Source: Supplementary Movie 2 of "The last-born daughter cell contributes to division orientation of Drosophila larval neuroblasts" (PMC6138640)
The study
The authors film neuroblasts, the neural stem cells of the fly larval brain, in cultured whole brains. These cells divide unequally and repeatedly, each time producing a smaller daughter called a ganglion mother cell. The authors ask what sets the orientation of each division.

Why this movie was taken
It is a descriptive recording of one neuroblast over two successive divisions, used to choose the time point for later measurements; no ablation or RNAi is mentioned. PH::RFP (magenta) marks cell membranes. Asl::YFP marks centrioles and Baz::GFP marks apical polarity; both appear in the same green channel. Left panel: merge; middle: Asl::YFP and Baz::GFP in grey; right: PH::RFP in grey. Yellow arrow: apical centriole. Yellow arrowheads: limits of the apical Baz crescent, when drawn. The printed clock (hh:mm:ss) runs from -00:12:43 to 00:47:16; what time zero marks is not stated. Scale bar 5 µm.

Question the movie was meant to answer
How does the distribution of Baz change through the cell cycle, and how does its timing relate to changes in cell shape?

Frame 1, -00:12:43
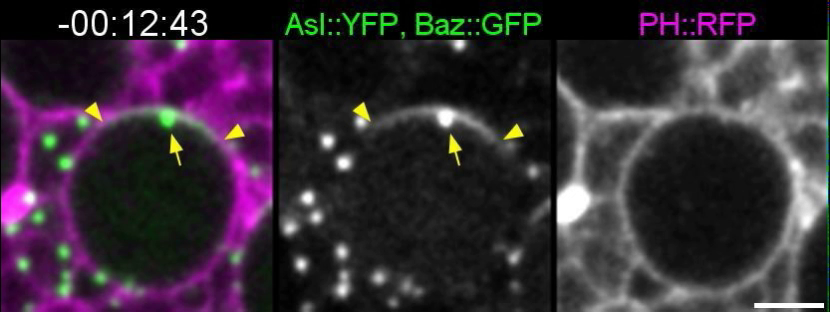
This neuroblast is already polarised and very probably in mitosis, close to its first filmed division. Baz, the fly Par-3, forms a sharp, continuous crescent over about a quarter of its cortex, which defines the apical side, while the rest of its membrane carries little detectable Baz. In neuroblasts generally, Baz works with Par-6 and aPKC to drive fate determinants to the opposite, basal cortex, and the spindle aligns with this axis, so the small ganglion mother cell inherits the determinants and the large daughter remains a stem cell. The apical centriole, marked by Asl, lies against the membrane inside the crescent, where a spindle pole aligned with the polarity axis would sit.

PH::RFP outlines a nearly circular cell about 12 µm across, with no furrow or elongation. The cell centre is as bright as its periphery in the Baz channel, so no nucleus excludes the signal; together with the tight crescent and the roundness, this points to metaphase, after nuclear envelope breakdown, although no DNA or spindle marker confirms it. The second spindle pole cannot be told apart from the centrioles crowded along the basal side. The smaller Asl-bearing cells packed around it probably include its earlier progeny.

Following two divisions will show whether Baz leaves the cortex between them, where it returns, and whether that happens before or after the cell rounds up.

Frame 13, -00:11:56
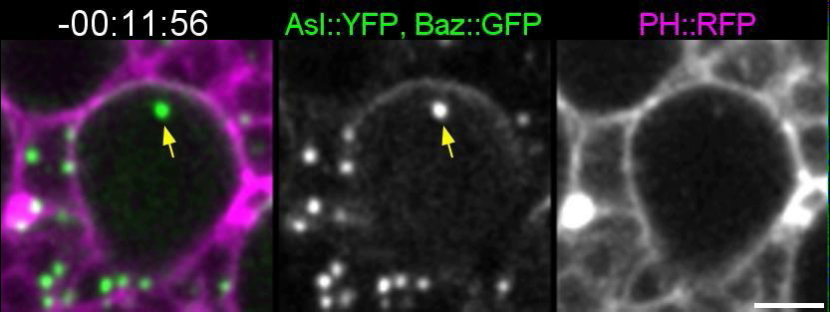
The neuroblast has entered anaphase and is starting to divide unequally. PH::RFP shows the circle first lengthening to about 13 by 11 µm along the polarity axis within 24 seconds, then becoming a pear whose apical half stays broad while its basal end narrows between the smaller neighbours. In other work, myosin clears from the apical cortex about a minute before the basal cortex, which lets the apical side expand first (PMC5680339).

Baz spreads from a compact crescent into a thin band reaching far down both flanks, about half as long again as before, while its strength over the apical cortex falls by more than a third. Stretching of the apical membrane would dilute it; in other neuroblasts the Par cap also breaks up in anaphase and its patches move toward the furrow (PMC6524966). The outline changes continuously from one step to the next, so this is one cell changing and not a jump to another plane.

The Asl-marked centriole now lies about 2 µm inside the apical membrane instead of against it, as expected if the expanding cortex moves away from the spindle pole.

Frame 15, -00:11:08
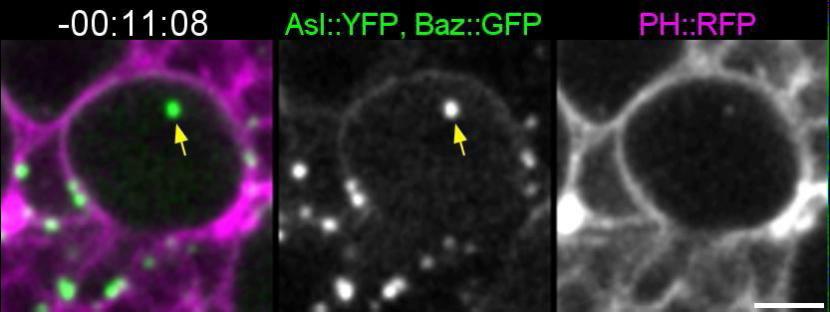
The neuroblast pinches off its basal daughter and is left as a closed oval, so this is cytokinesis. At -00:11:32 PH::RFP shows its two flanks turned inward at the basal end with a gap between them, the neck to the daughter; by -00:11:08 membrane closes that gap, and the neuroblast measures about 12.5 by 11 µm, wider across than along the polarity axis. An actomyosin ring probably drives the closure. The daughter itself is blurred among the small basal cells, probably because it lies partly outside this plane, and final abscission is not resolved.

Baz continues to fade as a thin, wide band with no crescent limits. Its total amount along the apical half of the cortex is now only a little over half of that in the opening crescent, so stretching alone cannot explain the loss and some Baz has probably left the membrane.

The neuroblast keeps its apical centriole, about 2.5 µm beneath the apical membrane, while Asl spots crowd the region where the daughter formed.

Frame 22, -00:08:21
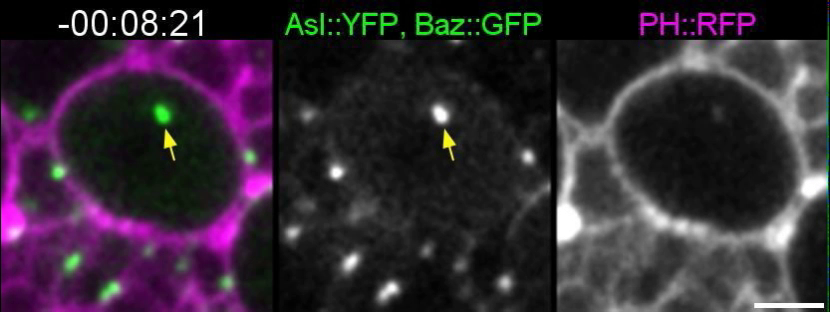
The neuroblast has left mitosis and is dismantling its polarity as it enters interphase. The remaining broad apical Baz band weakens step by step and is now barely above the cytoplasmic signal, about four minutes after it was a sharp crescent. Cytoplasmic signal rises only slightly, so the images cannot tell release into the cytoplasm from degradation. The Asl spot stays bright in the same channel, which argues against a general loss of signal.

A darker region appears in the cell centre, where signal was even before; it probably marks the daughter nucleus re-forming and excluding the cytoplasmic signal.

PH::RFP shows the cell keeping a smooth, slightly tilted oval outline about 13.5 by 10.5 µm. This is the shape left by cytokinesis, flattened along the division axis, and the cell has not yet been reshaped by its neighbours.

The centriole remains on the apical side, about 3 µm below the membrane, so its position persists as the Baz crescent disappears. Its spot looks slightly elongated at the end, possibly a centriole pair, but this is unresolved.

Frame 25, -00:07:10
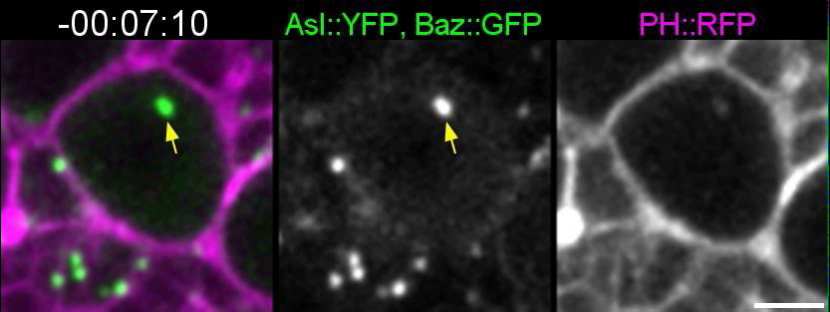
The neuroblast loses its smooth post-division oval, as expected of an early interphase cell whose cortex softens and is moulded by its neighbours. Over three successive steps, PH::RFP shows the cell narrowing by about 1 µm across, its flank straightening beside the large adjacent cell and its basal end gaining corners where neighbouring membranes meet. Low cortical tension would let the packed cells impose such facets, although neighbouring Asl spots also change, so a shifting focal plane may contribute.

The dark central region deepens further, consistent with a nucleus that continues to re-form or grow. Baz shows no apical crescent; its signal stays near cytoplasmic level, with only weak patches along the basal flanks that could belong to neighbouring cells.

The bright Asl-marked centriole remains apical, slightly closer to the membrane, but too slightly to show directed movement. Its steady position without detectable cortical Baz suggests that something else holds it there, probably interphase microtubules: in other work, the centrosome kept by the neuroblast stays an active microtubule organiser tethered to the apical cortex (PMC7433902).

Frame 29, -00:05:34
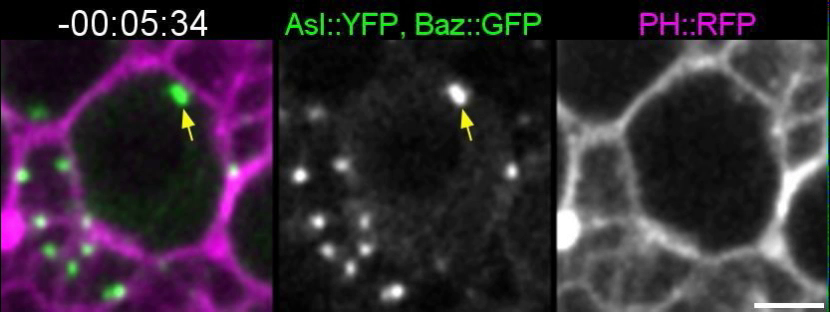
The neuroblast's apical centriole now approaches the apical cortex, although no Baz crescent has formed there. The Asl spot shifts the same way at each step, roughly 1.5 µm in total, and ends about 1 µm from the membrane, less than half its earlier distance. This extends the slight approach noted before and makes directed movement more plausible. Microtubules pulling on the cortex, or the nucleus shifting, could drive it. However, more Asl spots come into view in the neighbours, so a changing focal plane could also contribute. The spot remains elongated, compatible with a centriole pair.

PH::RFP shows the cell narrowing by about another 1 µm and becoming more angular, with a flank flattened against a small neighbour, the opposite of mitotic rounding. Baz stays at a weak cytoplasmic level around a darker central region, probably an intact nucleus, which fits interphase. If the movement is real, the centriole moves toward the cortex before visible Baz accumulation or rounding.

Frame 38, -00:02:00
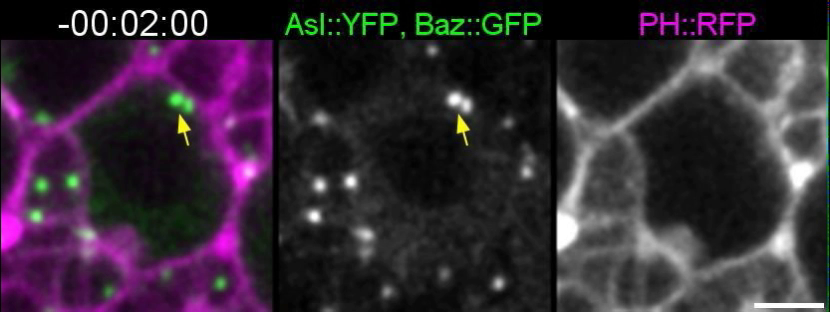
The neuroblast's apical Asl body now resolves into two centrioles, so the elongated spot in earlier notes was very probably a pair. It stays a single short rod at first, becomes notched late in the interval, then shows two unequal spots roughly 1 µm apart. The centrioles may be separating; in other work, neuroblast centrioles part in interphase, the daughter keeping its microtubules and apical place while the mother loses its activity and moves away (PMC7433902). A tilting pair could also look more separate, and Asl does not tell mother from daughter. Both remain near the apical cortex, but the earlier approach has largely stopped.

Baz still forms no crescent, and its faint cytoplasmic signal surrounds a dark, probably intact nucleus, consistent with interphase. PH::RFP shows one small neighbour bowing into the cell's flank. On the basal side a thick, bright patch of membrane begins to push into the neuroblast over a small cell. Other neuroblasts in this study grow plasma membrane extensions at the interface with their last-born daughter, so this is probably the same structure, and the small cell beneath it a candidate for the daughter just born. Neither rounding nor Baz recruitment has begun.

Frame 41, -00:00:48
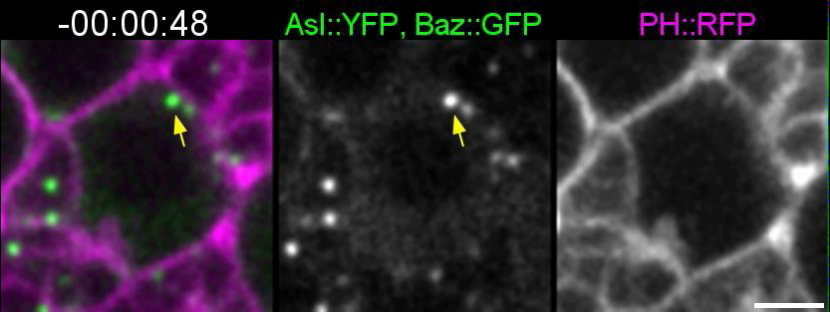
The neuroblast's two apical centrioles continue to part, which strengthens separation over a tilting pair. Their spacing grows from about 1 to 1.4 µm over successive steps, and the outer one fades while its partner stays bright and almost fixed beneath the apical cortex. This fits the known asymmetry, in which one centriole stays anchored by its microtubules while the other loses them and wanders off. The fading probably means the departing centriole is leaving the focal plane rather than losing Asl, and neither can be identified as mother or daughter by this marker.

Baz remains diffuse and faint around the dark, presumed nuclear region, with no apical enrichment, so centriole separation precedes any visible polarity rebuilding here. PH::RFP shows the cell still angular and moulded by its neighbours. The membrane bulge on its basal side sharpens into a knob projecting into the neuroblast, probably an extension growing from the interface with its last-born daughter, although that daughter has not been followed continuously in this plane. Neighbouring Asl spots rearrange between steps, so some focal drift persists. Rounding has not begun.

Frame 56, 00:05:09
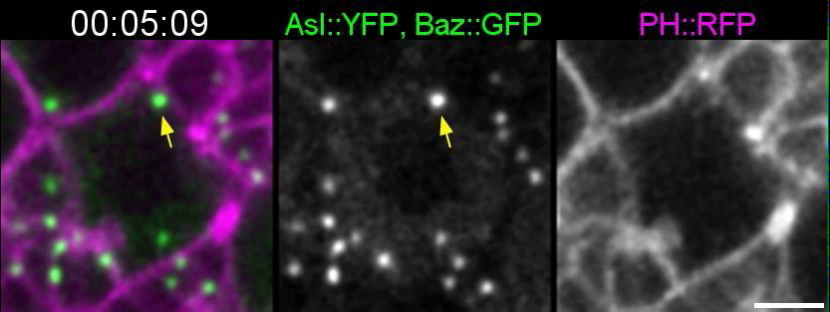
The neuroblast now keeps one centriole at its apical side while the partner drops out of view. The partner, fading earlier, is at most a faint shoulder beside the bright Asl spot at about two minutes and is undetectable afterwards. The retained centriole stays bright, about 1 µm under the apical cortex, shifting only slightly along it as the cell outline shifts too. This fits one centriole staying anchored while the other, probably inactive, drifts off, but its path is not seen. A weak Asl spot appears inside the basal cytoplasm at the end. It could be the departed centriole or one from a neighbour entering the focal plane, as many neighbouring spots come and go.

Baz remains diffuse around the dark presumed nucleus, with no crescent. PH::RFP shows the large apical neighbour now bowing into the neuroblast and the flank neighbours pressing inward, so its cortex still looks compliant, as in interphase. More than five minutes after centriole separation became clear, neither polarity rebuilding nor rounding is visible.

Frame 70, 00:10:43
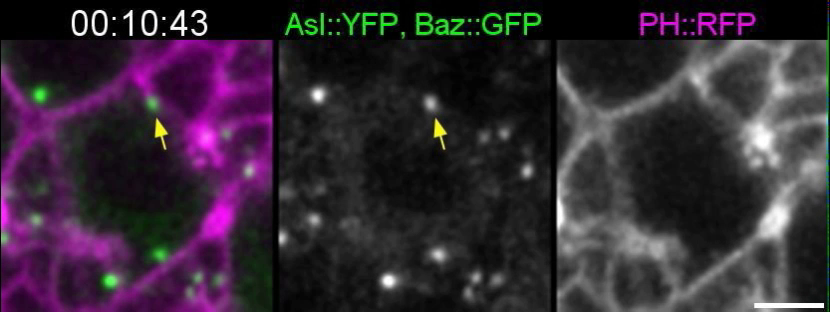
The neuroblast is still in an interphase-like state, but it now probably holds its two centrioles at opposite ends. The Asl spot in the basal cytoplasm briefly becomes as bright as the apical one at about six minutes, then fades, is lost and reappears at the end near the basal membrane, roughly 11 µm from its apical counterpart. Its repeated appearance inside the cell makes the departed centriole more likely than a neighbour's, although its path was never followed.

The apical centriole stays anchored and ends almost against the membrane. It dims from about 08:44 while a nearby cell's Asl spot stays bright, so it is probably leaving the focal plane rather than losing Asl.

Baz remains diffuse around the dark presumed nucleus, without a crescent. PH::RFP shows one flank bowing smoothly outward, then indented again beside a cluster of membrane blebs or folds, so this is not sustained rounding. Centriole separation thus appears well advanced before polarity or shape changes.

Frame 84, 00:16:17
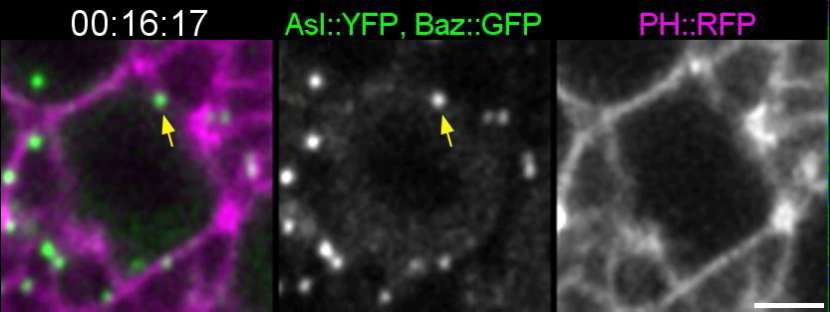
The neuroblast remains in an interphase-like state, with its centrioles apparently still at opposite ends and no sign of polarity being rebuilt. The apical Asl spot fades to its dimmest at about 12:42 to 13:30, then recovers by 16:17 without leaving its place just beneath the apical cortex. This reversal supports the earlier reading that it was slipping out of focus rather than losing Asl, and that it stays anchored.

Near the basal membrane, an Asl spot is bright until about 13:30, then dims, and two weak spots lie there by the end. One appears inside the neuroblast and the other on the shared membrane, so the departed centriole probably remains basal, but a neighbour's centriole could account for either spot.

Baz stays diffuse around the dark presumed nucleus. PH::RFP shows the blebbed flank indentation flattening, leaving a polygonal cell with straighter sides meeting at its neighbours' junctions. This is still packing by neighbours, not rounding; both rounding and Baz recruitment lag centriole separation by more than 15 minutes.

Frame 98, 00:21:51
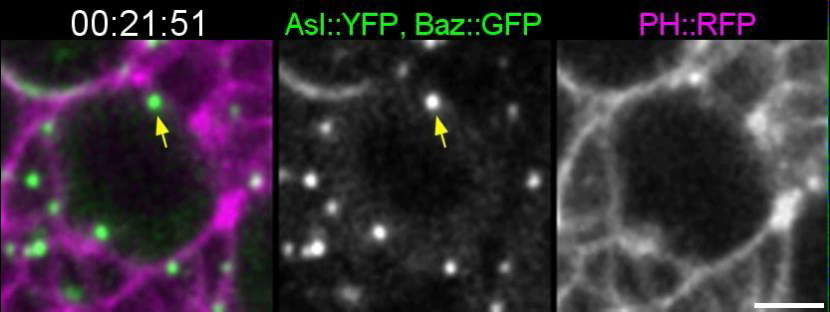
The neuroblast now starts to lose its facets while its own cortex still lacks a Baz crescent. From about 18 minutes, PH::RFP shows its straight basal side and corners curving out into a smoother outline, although the patch of membrane extensions still indents its basal flank. Rising cortical tension before mitosis could cause this, which would put the start of rounding before strong Baz recruitment, but changed packing or focus could contribute. The dark presumed nucleus persists.

The large apical neighbour, probably another neuroblast, does recruit Baz. An arc appears on its membrane by 19:52 and strengthens through 21:51, continuing beyond its contact with our cell, so it is probably the neighbour's own crescent. This shows cortical Baz is detectable here, making its absence from our cell more convincing.

The apical centriole stays put and brightens. A basal Asl spot, bright inside the cytoplasm by 19:04, travels nearly 4 µm toward one flank. It is probably the departed centriole, still mobile while its partner stays anchored, as in other neuroblasts, where the inactive centrosome wanders through the cytoplasm until prophase (PMC7433902).

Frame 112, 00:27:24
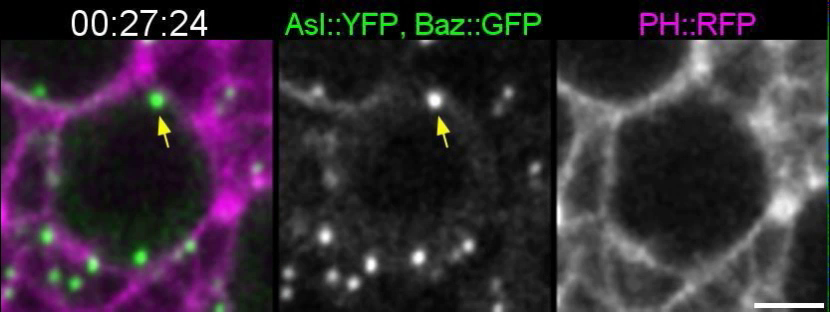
The neuroblast keeps rounding gradually, while any apical Baz of its own remains at the edge of detection. PH::RFP shows the extensions on its basal flank flattening from about 24 minutes, so the membrane facing its small basal neighbours smooths, and the outline nears a circle about 12 µm across, though the side against the small flank cell stays fairly straight. This change has now lasted several minutes, so rising premitotic tension becomes more likely, and drawing the extensions back in could supply membrane; tissue packing or focus could still contribute. A faint haze beside the apical centriole at the end might be the first Baz recruitment, but it barely exceeds cytoplasmic signal. The dark presumed nucleus persists.

The apical centriole stays bright and anchored. The basal Asl spot vanishes by 23:50, and several spots then appear along the basal membrane; one just inside it could be the departed centriole, but continuity is lost. The apical neighbour's crescent now has an Asl spot against it, supporting its identity as another polarised neuroblast, probably in mitosis; its crescent dims at the end, as it would if that cell were entering anaphase, though focal drift could also dim it.

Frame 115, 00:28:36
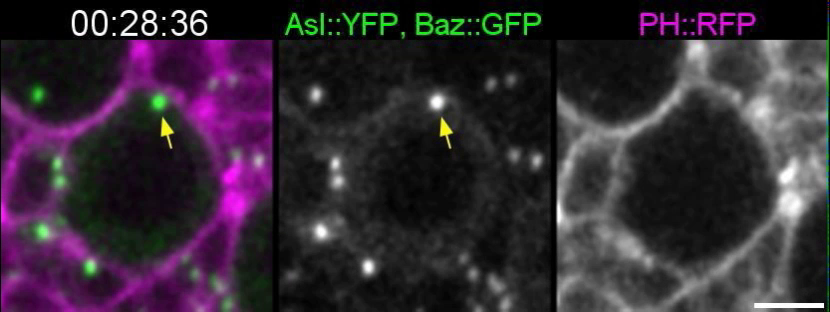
The neuroblast's rounding pauses while a first, faint trace of apical Baz appears. PH::RFP shows the large apical neighbour bulging further against it and the small flank cell bowing into it, so its apical end tapers between neighbours while the opposite flank stays smoothly curved. Its cortex therefore still looks deformable. At 27:48 and again at 28:36 a thin, weak Baz line runs along the apical cortex on the side of the centriole away from the neighbour's crescent, but it is missing in between, so recruitment is at most beginning. Elsewhere Baz remains a weak cytoplasmic signal around the dark presumed nucleus.

The apical neighbour's Baz arc disappears by 28:12, and its Asl spot now lies about 2 µm from the membrane. Loss of the crescent, retreat of the centriole and outward bulging together suggest that this neighbour is finishing its own division and pressing on our cell, although a focal shift could contribute, since basal Asl spots also vanish at 27:48.

The apical centriole remains bright and anchored. Asl on the flank resolves into two spots at the shared membrane, perhaps a neighbour's centriole pair; the departed centriole cannot be identified.

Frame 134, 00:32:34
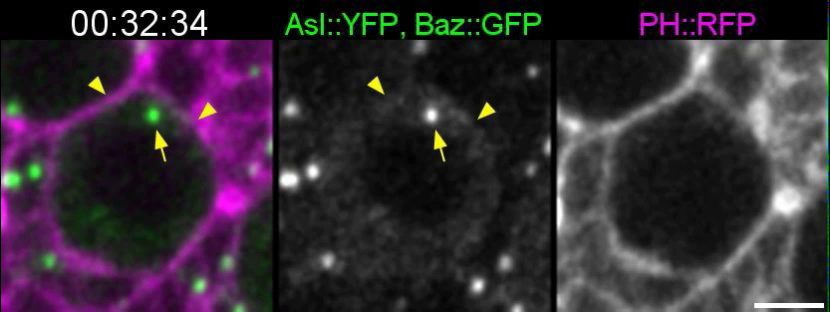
The neuroblast now begins to rebuild its apical polarity while its nucleus is still intact and its rounding is well under way. A thin, weak Baz arc beside the apical centriole is visible by 29:23 and flickers at the edge of detection; its limits are marked from 31:23, spanning roughly 7 µm with the centriole near its middle. By 32:34 it is patchy and clearest on one side of the centriole, so this is early recruitment rather than a mature crescent. In other neuroblasts, Baz also first forms a discontinuous apical structure in prophase (PMC6524966). Its alignment fits the retained centriole preserving the previous axis, but does not show that the centriole recruits Baz.

PH::RFP shows straight apical sides still meeting at a corner, but the outline as a whole is now within about 5% of a circle, less irregular than at any time since division. Baz recruitment and the later part of rounding therefore overlap here, and neither clearly comes first. The dark presumed nucleus persists.

The apical centriole ends about 2 µm beneath the membrane, slightly deeper than before, perhaps because of the apical corner or focal drift. An Asl spot inside the basal cytoplasm at 31:47 is probably the departed centriole, but it drops out of view again.

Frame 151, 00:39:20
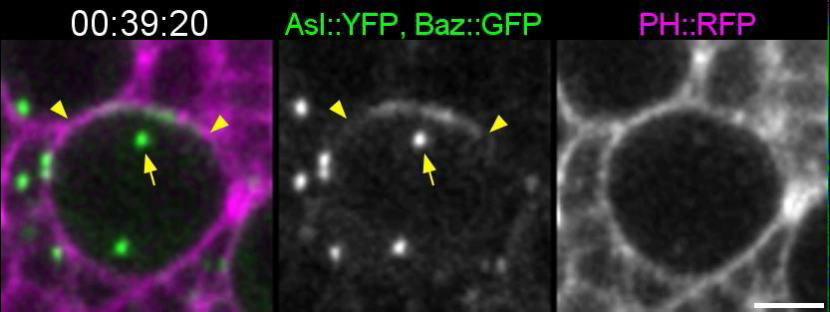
The neuroblast is now probably entering mitosis, consolidating its apical polarity as it completes rounding. Baz stays a faint, patchy arc until about 36:09, while PH::RFP shows an otherwise round cell with a remaining apical corner between its neighbours. That corner is smoothed away by 36:57, and Baz then becomes continuous by 38:08 and distinctly brighter by 39:20, over about 12 µm between its marked limits. Weak recruitment thus accompanies the last stages of rounding, while the strong crescent forms just after the cell is round. Higher cortical tension could explain why the neighbours no longer facet the cell, now nearly circular and about 12 µm across.

The dark nuclear region persists through 38:08, starts to fill by 38:32 and largely blends into the cytoplasm by 39:20, consistent with nuclear envelope breakdown, although without a nuclear marker this is an inference. Strong Baz accumulation therefore begins before the nucleus opens.

An Asl spot inside the cell, probably the departed centriole, is back in view by 32:58, is followed from about 33:46, and moves from one flank toward the basal pole, ending about 8 µm from the apical one. The line joining them swings toward the crescent's middle, as expected if a spindle is being set up along the polarity axis. The apical centriole stays about 2 µm beneath the cortex.

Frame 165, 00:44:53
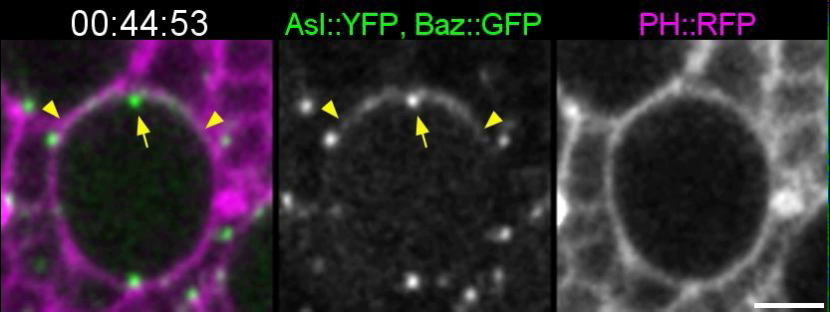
The neuroblast now appears to have built its spindle along the Baz axis and, by the end, is probably entering anaphase. Its centrioles first sit about 7 µm apart at 40:07, then move in opposite directions within about 70 seconds, the apical one reaching the Baz crescent and the basal one the opposite cortex. Spindle elongation with astral pulling, probably through the Pins/Mud/dynein pathway known in neuroblasts, would explain this, although an unlabelled spindle tilting into focus could contribute. Signal filling the cell centre by 40:07 supports nuclear envelope breakdown.

The axis varies slightly, then settles with the apical centriole near mid-crescent. The crescent narrows by about a third between 39:20 and 41:42 while its total Baz barely changes, so Baz already on the cortex is probably being gathered toward the pole; in other neuroblasts, actin-dependent flows compact the Par cap around nuclear envelope breakdown (PMC6524966). It stays bright to about 44:30, then looks somewhat thinner and wider by 44:53. PH::RFP shows a nearly circular cell until 44:06, then elongation from about 12 to 13 µm along the polarity axis, without a furrow. Strong Baz polarity therefore precedes division-related elongation.

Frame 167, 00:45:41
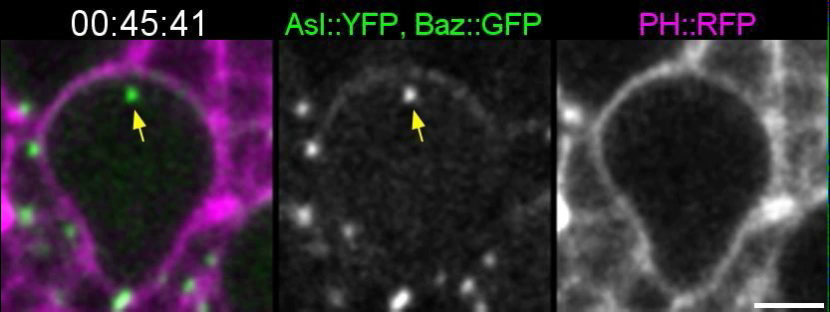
The neuroblast is now clearly dividing unequally, passing from anaphase elongation to the start of furrowing, which supports the earlier anaphase reading. PH::RFP shows it lengthening from about 13 to more than 15 µm along the polarity axis while its apical half broadens and its basal part narrows. By 45:41 both flanks turn inward in the basal part, so the cell is probably cutting off a small basal daughter, although the two are not yet separate. In other work, myosin clears from the apical cortex first, letting that side expand while contractility concentrates at the basally shifted furrow (PMC5680339).

Baz has dimmed over both steps into a thin, wide arc without marked limits. The arc lengthens by about a fifth, but its total signal falls by about 30%, so stretching dilutes it and some Baz has probably left the cortex as well. The apical centriole barely moves as the cortex expands away from it, leaving a gap of nearly 2 µm. Asl at the basal pole resolves into two spots, then a rod: a centriole pair, or a neighbour's centriole alongside.

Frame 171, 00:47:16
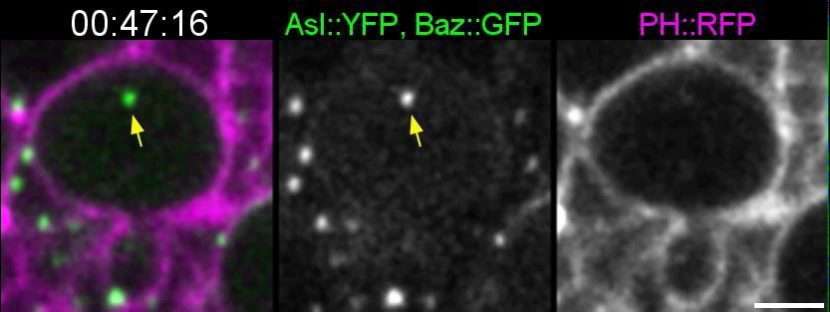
The neuroblast completes most of its unequal cytokinesis while its Baz crescent disperses. PH::RFP shows the basal half narrowing to a neck by 46:05, which then closes to a thin gap by 47:16, leaving a flattened neuroblast about 13.5 by 10.5 µm and a basal ganglion mother cell only about 4 µm wide. An actomyosin ring probably drives this; final abscission is not resolved.

Baz still forms a thin arc at 46:05, now reaching far down both flanks, then fades step by step through 46:29 and 46:53 to near cytoplasmic level at 47:16. The total along the apical half falls to about a third of that at 45:41, so dilution by stretching is not enough and Baz probably leaves the membrane. The spreading before loss fits other neuroblasts, where the Par cap breaks into patches that move toward the furrow and then dissipate into the cytoplasm (PMC6524966); patches are not resolved here. The Asl spot and a neighbour's Baz arc persist, which argues against a general loss of signal.

The neuroblast keeps its apical centriole, now nearly 3 µm deep; an Asl spot at the daughter's far edge may be its inherited centriole. The pear, neck and flattened oval repeat the shapes of the first division, about 57 minutes earlier, with the same fading of Baz.

